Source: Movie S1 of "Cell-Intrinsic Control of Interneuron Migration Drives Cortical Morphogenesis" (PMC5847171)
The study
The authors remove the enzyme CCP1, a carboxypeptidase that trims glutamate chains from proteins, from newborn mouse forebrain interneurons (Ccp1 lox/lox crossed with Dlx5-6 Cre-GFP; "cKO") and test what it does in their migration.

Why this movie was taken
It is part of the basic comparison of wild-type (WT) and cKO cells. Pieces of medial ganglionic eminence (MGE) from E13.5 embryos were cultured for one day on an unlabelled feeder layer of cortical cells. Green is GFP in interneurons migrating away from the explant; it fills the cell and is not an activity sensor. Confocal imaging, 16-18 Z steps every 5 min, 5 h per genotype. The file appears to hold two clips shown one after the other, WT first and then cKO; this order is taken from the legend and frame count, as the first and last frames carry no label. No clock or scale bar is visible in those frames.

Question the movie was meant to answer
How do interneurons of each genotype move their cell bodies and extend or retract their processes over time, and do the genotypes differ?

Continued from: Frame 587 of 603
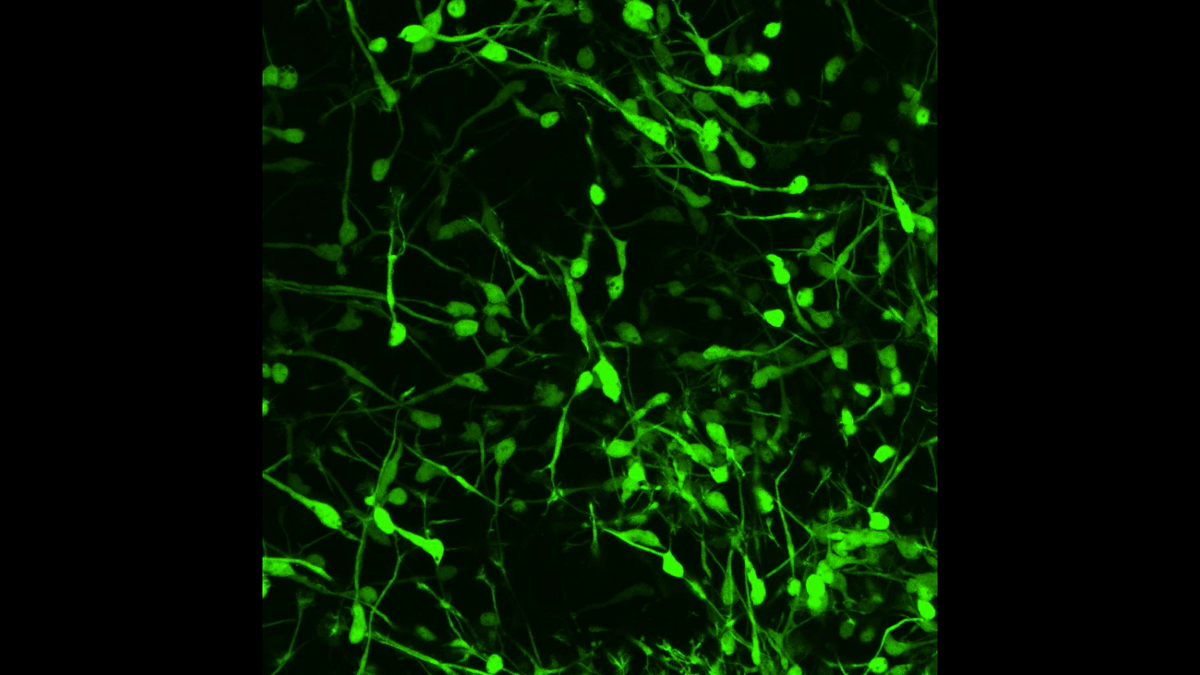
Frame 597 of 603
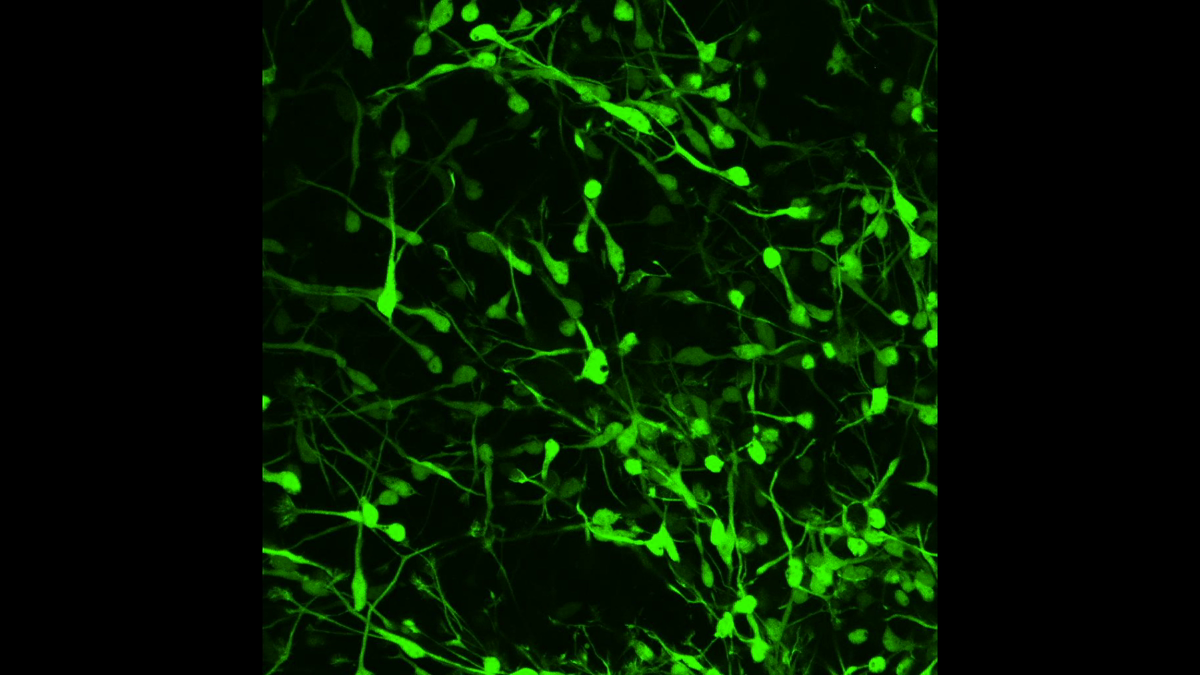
These cKO neurons still concentrate much of their nuclear travel into short episodes, which argues against an absolute need for CCP1 in pulling or rear contraction. Beside the bright central neuron, one soma leapt away down its long process, then crept as the process ahead shortened and bent near its tip. The spindle-shaped neuron above withdrew the opposite way, while the bright soma hardly moved and rounded up. The dark spot inside it could be a GFP-free vacuole or an overlapping object. Near the upper cluster, another soma leapt along its thick process, then almost stopped.

The neuron with the upright process instead advanced slowly, then faster, while its tip kept extending. At the lower left, a follower closed steadily on a nearly stalled leader, from which a long process with a spread growth cone now extends, probably renewed exploration.

In the lower middle, another soma caught up with one that had nearly stopped, supporting a shared path. Any genotype difference still needs measured pauses and step lengths.

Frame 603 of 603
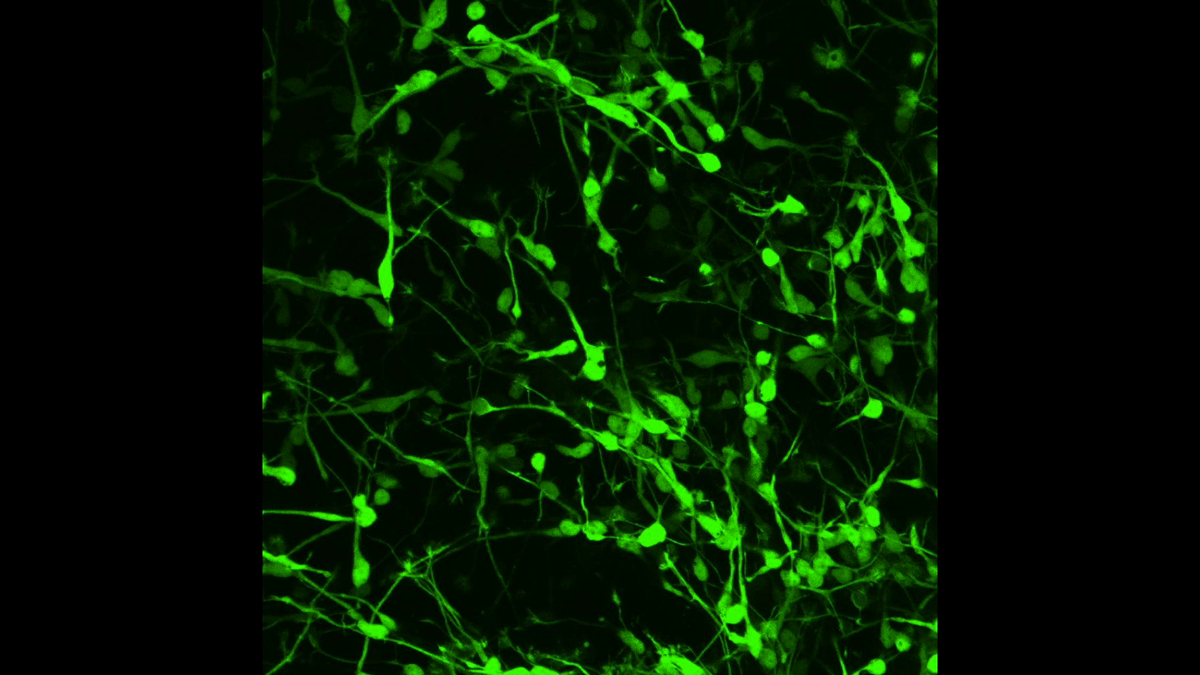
These cKO neurons still translocate past one another. Beside the bright central neuron, a small soma reached and overlapped the bright soma, and a stretched soma then emerged opposite along a forked process. That is probably one cell crossing, since the bright cell hardly moved. The dark spot stayed with the bright soma, favouring a vacuole over a passing object.

To the right, two somata converged on one upright path. Both moved quickly first and then slowed, and one turned from its own process onto that path, so neighbours probably share a substrate without stopping each other. Near the upper cluster, the soma that had nearly stopped resumed steady advance. At the lower left, the leader's process lengthened as its soma stayed put, supporting renewed exploration.

Nuclear movement, pausing and tip growth all persist without CCP1. Any change is probably quantitative, perhaps through altered actomyosin contraction, and needs step lengths and pauses compared over many cells to show it.

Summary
Cortical interneurons crawl by extending a branched leading process, pausing, then moving the nucleus up it. In other work, a centrosome/Golgi swelling leads, and actomyosin contraction behind the nucleus with some microtubule pulling brings it forward [PMC4396449]. Title cards name each clip, and three file frames equal one 5 min exposure, so each clip is a continuous 5 h.

In the WT clip (121-301), cells alternated pauses with jumps at individual times. At 121-145 one soma jumped to the swelling ahead of it, waited about 10 min while its other branch vanished, and jumped again; at 145-169 the central cell lost its unused fork branch just before leaping. At 217-247 tips extended while somata waited. By 301 one marginal neuron had shown extension, swelling, leap and process shortening in sequence. Other cells moved in smaller, steadier steps.

In the cKO clip (423-603), a different and denser culture, neurons also branched and made small steps (441) and large jumps (459, 507). One reversed polarity (491-507), others jumped after swellings appeared (473, 533), and somata gathered and left groups (563-575). Two growth cones wrapped a round body that then shrank and vanished (509-519). By 603 the field was more crowded, and cells still moved past one another.

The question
The movie answers partly. It shows well how cells move: tip and nucleus advance separately, somata alternate pauses with jumps or take near-continuous steps, and branches are selected and withdrawn (121-301 for WT; 423-603 for cKO). CCP1 is therefore not essential for polarity, branching, process remodelling or nuclear translocation.

Whether the genotypes differ is not answered here. Both clips contain short steps, large jumps and stationary cells (193, 217 versus 441, 459, 587). Automated soma tracking (92 WT and 201 cKO track segments) also found no clear difference: near-zero steps made up 45% (95% interval 40-49%) in WT and 43% (41-46%) in cKO, and step-to-step variability was the same. The same tracks made artificially steady had less than half that variability, so complete loss of saltation would have shown. The tracker loses cells at large leaps and in crowds, and there is one field per genotype, so a moderate change in pause length, jump frequency or amplitude remains possible, perhaps through myosin light-chain kinase.

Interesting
1. The cKO field became strikingly crowded: detectable somata rose from about 60 to 95, mostly between about 495 and 560, while WT stayed near 34-41. Less pausing could let more cells enter, but explant size, higher starting density or distance could explain it. Confidence in crowding is high, in a genotype cause low. Count cells crossing a fixed line in matched explants, blinded, alongside single-cell pause times.

2. Neurons followed similar paths and passed or met without obvious repulsion (193, 473, 533, 603). They may share a feeder-cell or neurite substrate. Confidence is moderate, because projected depth can mimic contact. Label feeder processes, analyse the Z stacks, and compare uniform or patterned substrates.

3. In two WT cells the soma waited at a fork until the losing branch was withdrawn, then leapt (121-155); another cell pruned a branch with little soma movement (247). Branch loss may release the next jump, or both may follow one signal. I am fairly confident of the sequence, less of the mechanism. Image centrosome, nucleus and actomyosin reporters together, then cut or locally relax the losing branch.

